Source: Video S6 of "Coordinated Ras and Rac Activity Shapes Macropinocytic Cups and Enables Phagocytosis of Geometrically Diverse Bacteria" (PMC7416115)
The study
The authors investigate how Dictyostelium discoideum amoebae organise the cup-shaped protrusions used to take up fluid (macropinocytosis) and particles (phagocytosis). They study RGBARG, a protein with RCC1, RhoGEF, BAR and RasGAP domains, partly by disrupting its gene.

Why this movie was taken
To follow signalling at macropinocytic cups over time in cells with and without RGBARG. Left panel: Ax2, the axenic laboratory parent strain (which already carries a mutation in another RasGAP, NF1). Right panel: RGBARG− knockout cells made in Ax2. Both express PHCRAC-GFP, shown in greyscale, a reporter that binds the membrane lipid PIP3 and is used to mark the interior of cups; unbound reporter gives a dimmer signal in the cell body. Each frame is a maximum intensity projection of live Airyscan confocal images. The printed clock runs from 0 to 1990 sec over 200 frames, so about 10 s per frame. Scale bar 10 µm.

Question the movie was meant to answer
How do PIP3-marked membrane regions and internalised vesicles behave over time in each strain, and do the two strains differ?

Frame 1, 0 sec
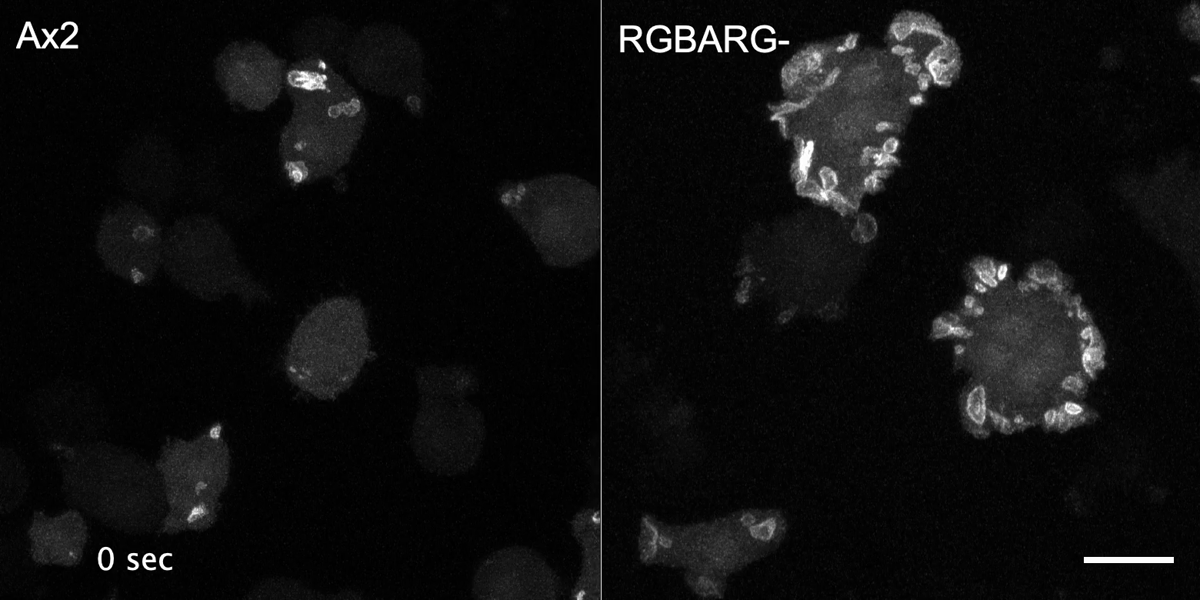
These amoebae feed by macropinocytosis, drawing up cups of membrane that close around fluid. In Dictyostelium generally, a patch of active Ras and PIP3 defines the cup interior, while Rac-driven actin polymerisation at its border pushes up the rim. After closure, the vesicle normally loses PIP3 as phosphatases convert it. RGBARG could couple the two zones: its RasGAP domain would restrain Ras, its RhoGEF domain would promote Rac activity, and its BAR domain could help place it on curved membrane. The movie tests what happens to PIP3 domains without it, against an Ax2 background where loss of NF1 has already relaxed Ras control.

At the start, Ax2 cells confine PIP3 to a few small domains, often at one or both ends, with PHCRAC-GFP otherwise diffuse in the cytoplasm. The two brightest knockout cells instead carry many PIP3-rich ruffles, cups and rings around nearly their whole margin, as if the limit on domain number or extent were loosened. These cells are also larger, roughly 17 µm or more across, which could itself allow more domains; a smaller knockout cell has only a few, mostly near its ends. In a projection, a ring may be an open cup or a sealed vesicle, so only time will distinguish them.

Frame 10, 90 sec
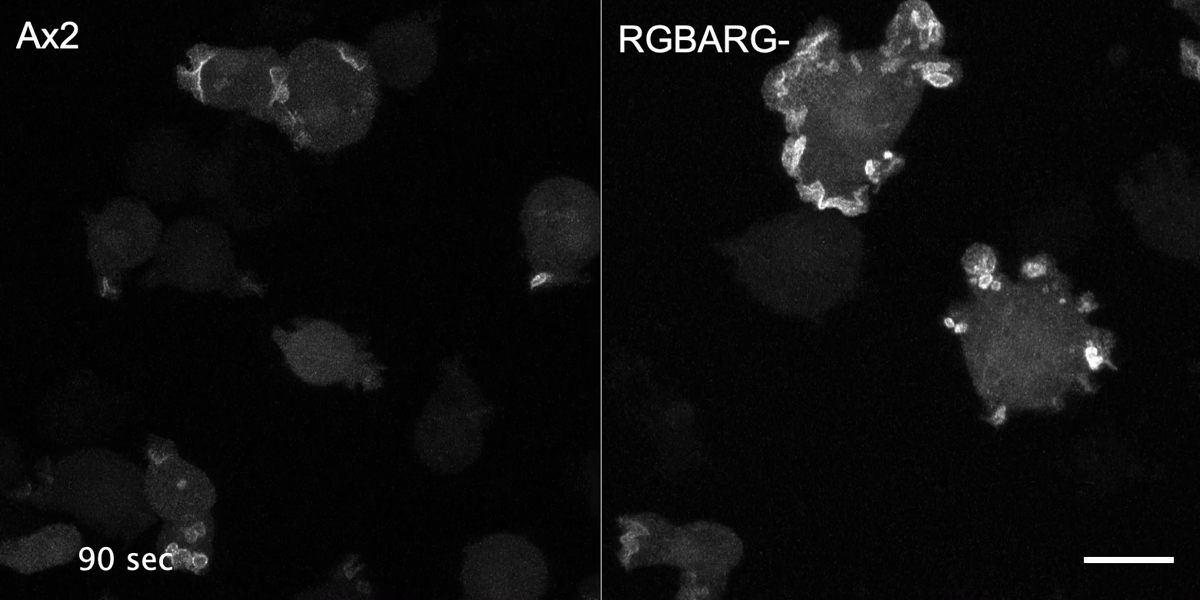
Both strains are turning over their PIP3 domains, so losing RGBARG does not lock the signal on. In the upper Ax2 cell, the domains at both ends move inward as compact clusters of rings by 40 sec. The brighter cluster is still clear at 60 and gone by 70, while new PIP3 sheets open on the margin from 50. This fits cup closure followed by PIP3 removal, with fresh Ras/PIP3 patches starting before the old ones clear. The cell then spreads to about one and a half times its area by 80, with a speckled PHCRAC-GFP texture, perhaps a PIP3 wave on its lower surface, as axenic cells lacking NF1 often make (PMC5154761).

In the knockouts, a ring inside the upper cell fades and crumples from about 40 sec. The round cell's large marginal ring lasts to 60 sec, is faint and collapsed at 80, and has gone by 90. Both were probably sealed vesicles, with PIP3 phosphatases still active.

The upper knockout keeps renewing extensive ruffles, but the round one drops to fewer, compact clusters, and its dim neighbour loses its visible domains despite being large. Abundant domains are therefore not constant in knockouts, and size alone does not ensure them, though that neighbour's weak reporter could hide some.

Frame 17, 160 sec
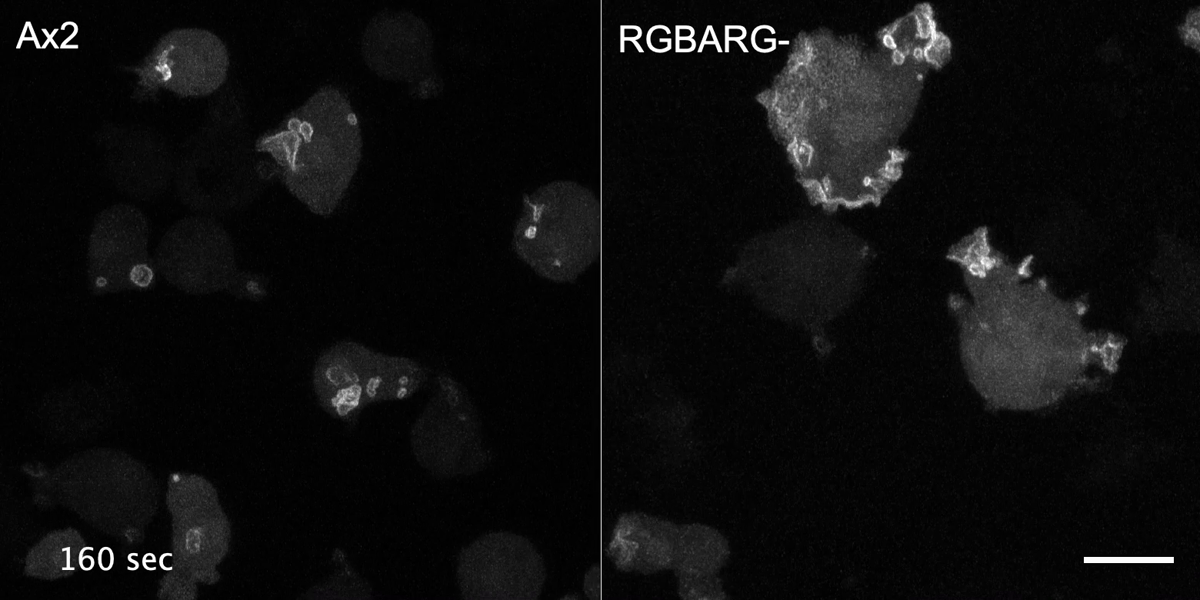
Ax2 cells carry several PIP3 domains from open membrane to apparent vesicles here. In the left-hand cell of the touching pair, PHCRAC-GFP marks an open crescent at 140 sec that curls further at 150 and becomes a ring about 2.5 µm across at 160, as expected of a cup sealing. The central cell has no strong domain at 90 sec and raises a PIP3-rich sheet at one end by 100, which expands to 120 but leaves only two small rings by 150-160. A second, more diffuse patch spreads over the opposite end from 130 and gives the larger cluster of rings, so the cell runs two domains through closure at once. In the upper cell, a small ring dims but persists from 110 sec, so PIP3 removal is not always quick.

The upper knockout keeps ruffling at much the same sites, and fine-grained PIP3 signal covers a broad part of one flank, as if the domain lay flat rather than folded into cups. Yet it also clears an elongated ring about 3 µm long in a corner lobe, which is bright to 110 sec and gone by 130. The round knockout concentrates its signal on two main protrusions, and its dim neighbour regains a small domain, so its silence was temporary.

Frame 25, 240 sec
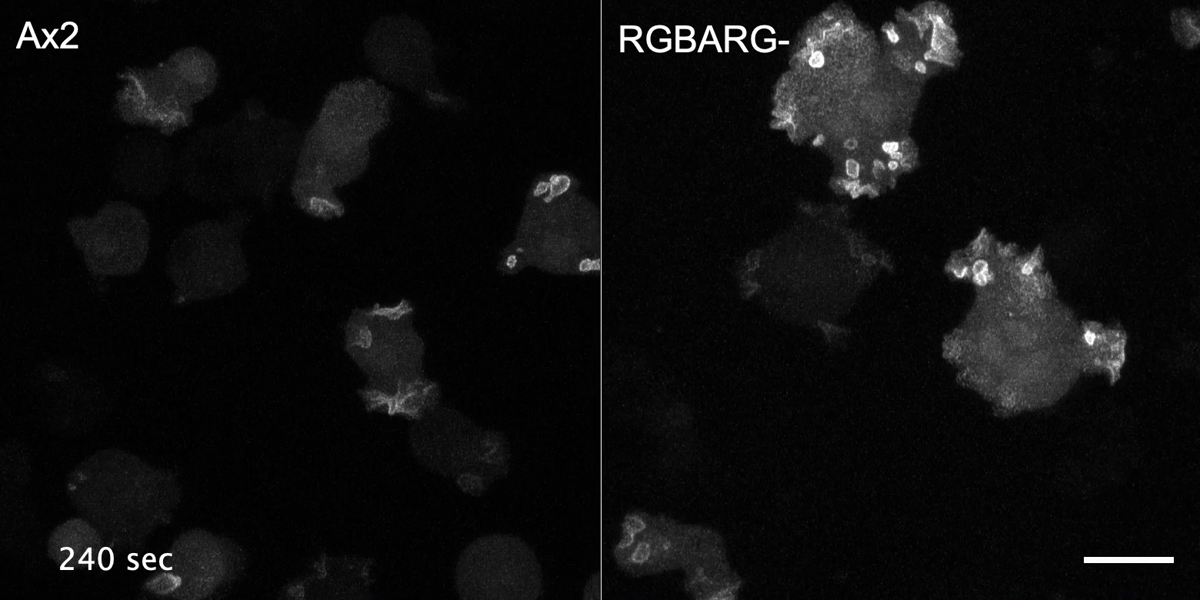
Ax2 cells complete the cycle from sealed cup to PIP3-free vesicle here. In the left cell of the touching pair, the ring formed at 160 sec holds its signal to 180, is dimmer at 190, faint at 210 and gone by 230, with little change in size. This supports sealing, followed by PIP3 removal over about 40 sec, probably by phosphatases: in other Ax2 cells the breakdown product PI(3,4)P2 rises strongly once cups close (PMC7614961). The central cell's clustered rings break down between 190 and 210 sec, yet it already has new PIP3 sheets at both ends by 190. Making new domains evidently need not wait for old ones to clear. The right-edge cell turns its ruffles of 190–200 sec into rings by 210.

Knockouts also make rings, but mostly small ones. By 230–240 sec compact bright rings, about 1–2 µm across, sit among the ruffles of the two bright cells, and the lower-left cell's ruffle gives way to rings. One ring lying inside the upper cell from 190 is already fading at 240, as a sealed vesicle would. The round cell, meanwhile, begins to spread a speckled PIP3 signal over previously bare surface, first beside its upper protrusion and by 240 along its lower margin.

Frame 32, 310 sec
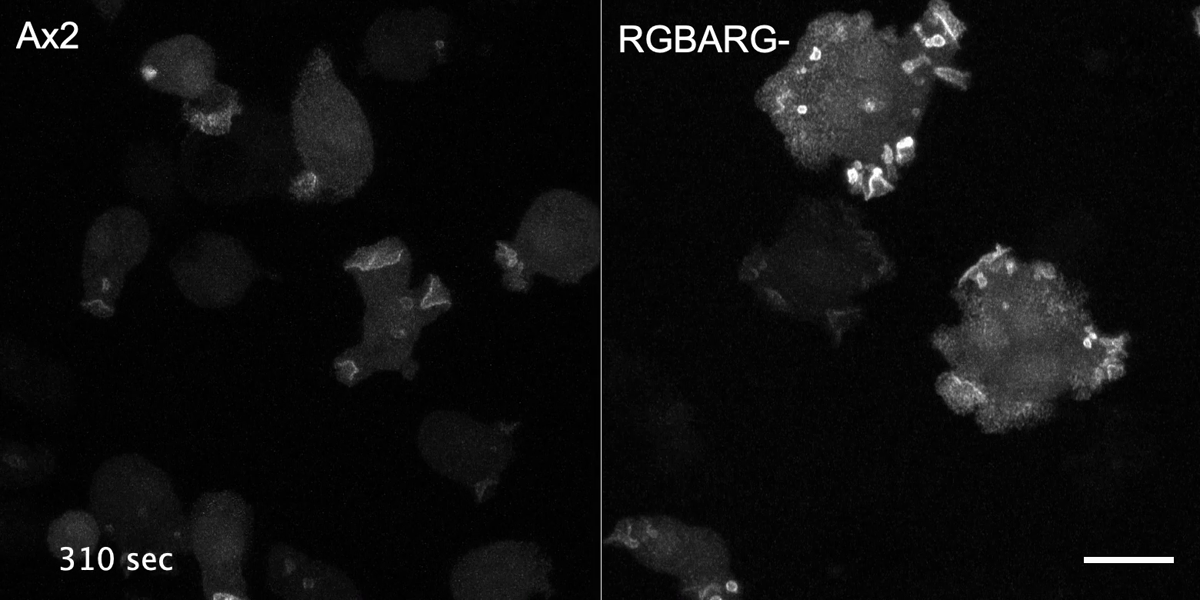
Ax2 cells divide a broad PIP3 domain into separate, independently maturing units. The central cell's lower sheet splits at 250 sec into two cups at opposite corners by 260, and by 280 it has several protruding domains. Splitting is also the commonest origin of new cups in other axenic cells (PMC5154761). Rings about 1-2 µm across appear beside two of these domains by 280 and dim by 310, so small closures also occur with RGBARG and are not a knockout trait. The right-edge cell's rings, present since 210, mostly fade between 260 and 280, before a ruffle grows nearby. The upper-left cell instead compacts its 250-260 ring into a bright spot that persists, perhaps a shrinking vesicle or collapsed cup.

The knockouts also clear rings: one in the upper cell dims from about 290 and is no longer distinct by 310, probably a sealed vesicle losing PIP3. The round knockout's main change is the opposite: speckled PIP3 signal creeps over its shoulder and lower margin, which bulge outward, and the cell spreads by about a tenth. Such a broad, shallow domain differs from a cup and could be a wave on the lower surface. Even the dim neighbour holds several faint domains at much the same sites, so domain maintenance differs more clearly here than vesicle clearance.

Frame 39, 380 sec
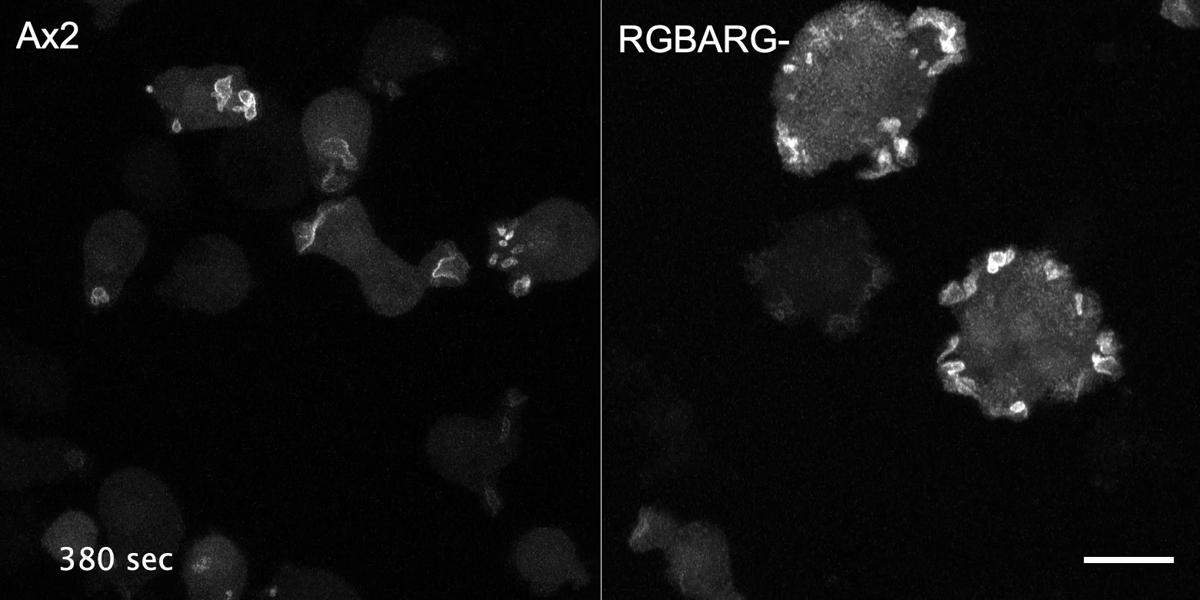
A PIP3 domain in Ax2 appears to sustain the protrusion it sits on, and the central cell loses both together. Its lower patch closes to a ring about 1.5 µm across by 320 sec. The ring is drawn into the cell body by 360 as that protrusion retracts, and it has gone by 370, so PIP3 removal took under a minute. The two remaining domains persist at opposite ends and the cell stretches between them, perhaps because each keeps driving actin assembly. The upper-left cell splits its ruffle into separate folds by 330, which tighten into bright loops by 380. The cell beside it spreads a small patch into large folds by 340–360, which then dim.

The round knockout does something similar all round its edge: the speckled, spread PIP3 signal of 310 sharpens into continuous folds along the lower margin by 350, which break into many compact cups around nearly the whole margin by 370–380. Without RGBARG, a broad domain can therefore still condense, but at many points at once. Competition between domains may be weak, though this cell's large perimeter could contribute. The lower-left knockout loses its rings and keeps one main domain, so multiplicity is not universal.

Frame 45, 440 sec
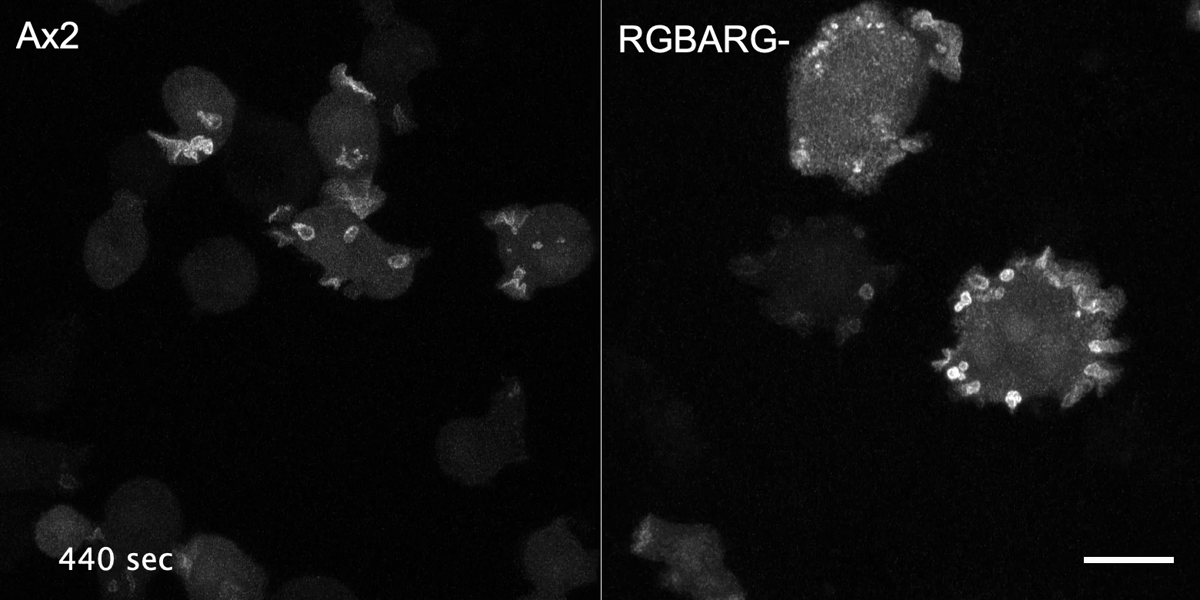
Ax2 shows the full handover from one round of cups to the next. The central cell's sheet folds at 390 sec and resolves by 400–410 into two rings, up to about 2 µm long, which move inward. Its opposite sheet narrows into a ring by 440 as that protrusion retracts. With both ends apparently sealing, the stretched cell shortens, supporting the idea that open domains sustain their protrusions. Small PIP3 ruffles then open at several marginal sites by 430–440, perhaps because closure releases signalling components or ends inhibition by the old domains. The cell above draws its folds into adjoining rings by 410, which break into fragments by 440 while new ruffles grow at both of its ends, one of them pressed against the central cell.

The round knockout also makes compact rings, about 1–1.5 µm across, but several remain bright near the margin among persistent ruffles. They may be small vesicles or still-open cups. The upper knockout loses much of its clustered signal, leaving small puncta and one large ruffled protrusion, so its extensive activity can subside.

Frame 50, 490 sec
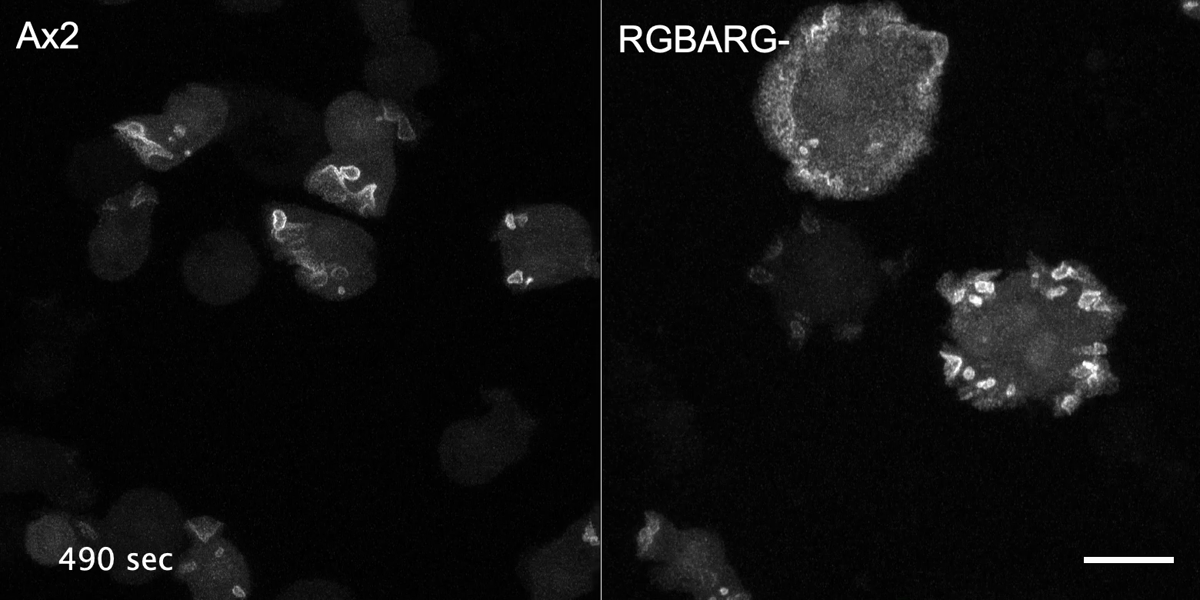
The upper knockout converts scattered PIP3 spots into one extensive marginal zone. From 450 to 490 sec it rounds up and spreads, gaining about a quarter in area, while its large protrusion flattens into the outline and a finely textured PHCRAC-GFP band extends along much of its edge. Without RGBARG, Ras/PIP3 signalling probably spread laterally here rather than being confined to a cup. The widening footprint and loss of other structures suggest a PIP3 wave running outward under the cell: in axenic cells, basal waves flatten the cell and suppress other large actin structures (PMC5154761). Overlapping thin ruffles could look similar in projection. Its earlier quiet phase was therefore temporary.

Knockout vesicles still clear. The dim cell's marginal ring fades by 480 and is gone at 490, while small faint rings inside the round cell at 470–480 nearly vanish by 490. Several bright marginal rings of the round cell persist.

In Ax2, the central cell's rings crumple and disappear by about 480 as new ruffles build. The cell above loses its upper domain without obvious closure by 470, while its lower sheet expands and folds into a loop by 490, perhaps through competition for shared signalling components. The right-edge cell condenses two ruffles into compact cups or rings.

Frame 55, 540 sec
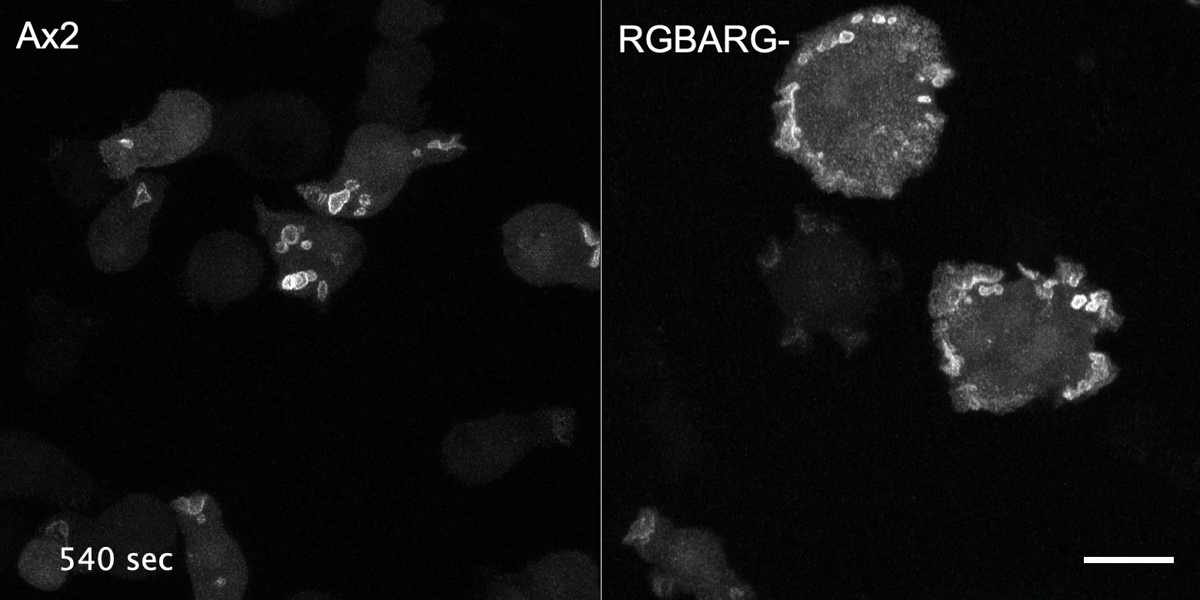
Ax2 cells are resolving broad PIP3 domains into groups of separate rings. The central cell's marginal folds gather into two clusters by 510 sec and become multiple rounded rings by 530–540, while a long loop in a lower protrusion shortens to a small ring as that protrusion retracts. One ruffle can thus apparently close at several points. The cell above narrows its sheet into a ring about 2.5 µm long, yet its other end, which has regained a domain, extends a thin protrusion. The upper-left cell tightens its folds by 520, then loses most PIP3 within 20 sec, leaving one compact bright spot inside the margin. The cup may have mostly aborted and sealed only a small vesicle.

The upper knockout's continuous band also breaks up, leaving small rings about 1 µm across in a row beneath its upper margin by 540, and thicker folds elsewhere. Extended signalling without RGBARG is therefore not incompatible with resolution, but here mostly yields small units. The round knockout loses its lower marginal rings by 520–530, so some were probably vesicles, while broad ruffles regrow around them.

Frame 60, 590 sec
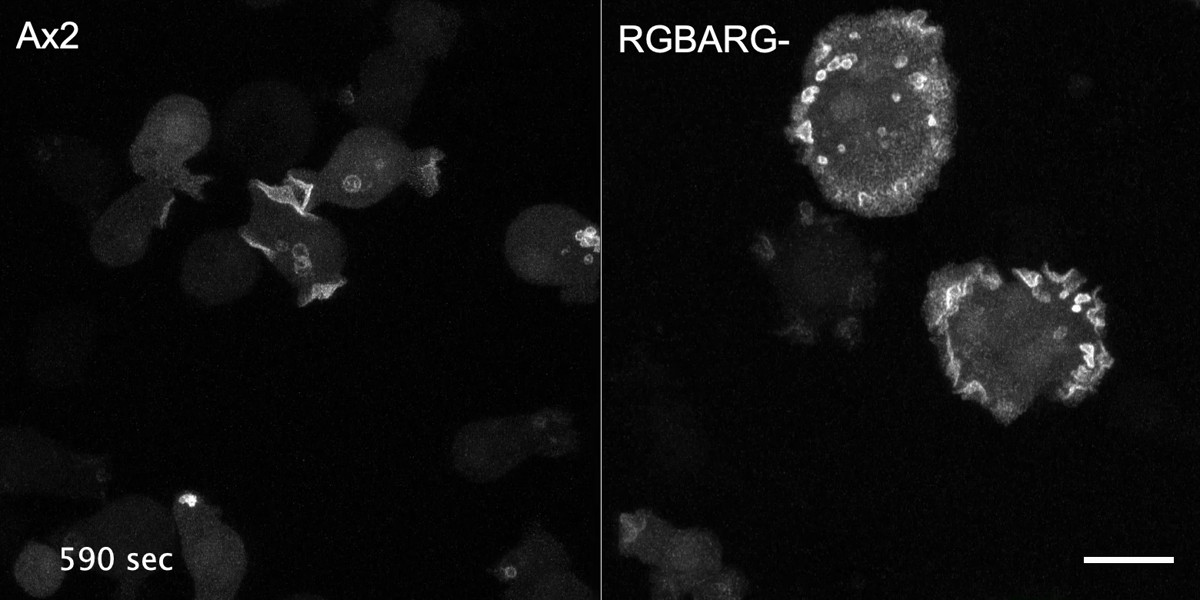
Ax2 cells repeat the handover here, and new cups open while the old vesicles are still clearing. The central cell and the cell above both raise PIP3 sheets where they touch by 560 sec, and the central cell adds others along its flank and lower end by 590, as its rings of 540 dim and lie deeper in the cell. The cell above tightens its long loop into a compact ring by 570. That ring then dims and moves inward, while the forked protrusion at its opposite end shortens into a broad ruffle. This strengthens the case for sealing and, probably, phosphatase action.

The upper knockout shows the same sequence on a smaller scale. A compact bright structure near its lower left margin is dimmer and further inside by 590, and other small faint rings appear in the interior. Meanwhile a row of rings stays bright near its upper left edge, and fresh folds form along the lower margin. The round knockout holds long folds on one flank throughout, so without RGBARG small vesicles probably bud and mature while much of the surrounding PIP3 domain stays active.

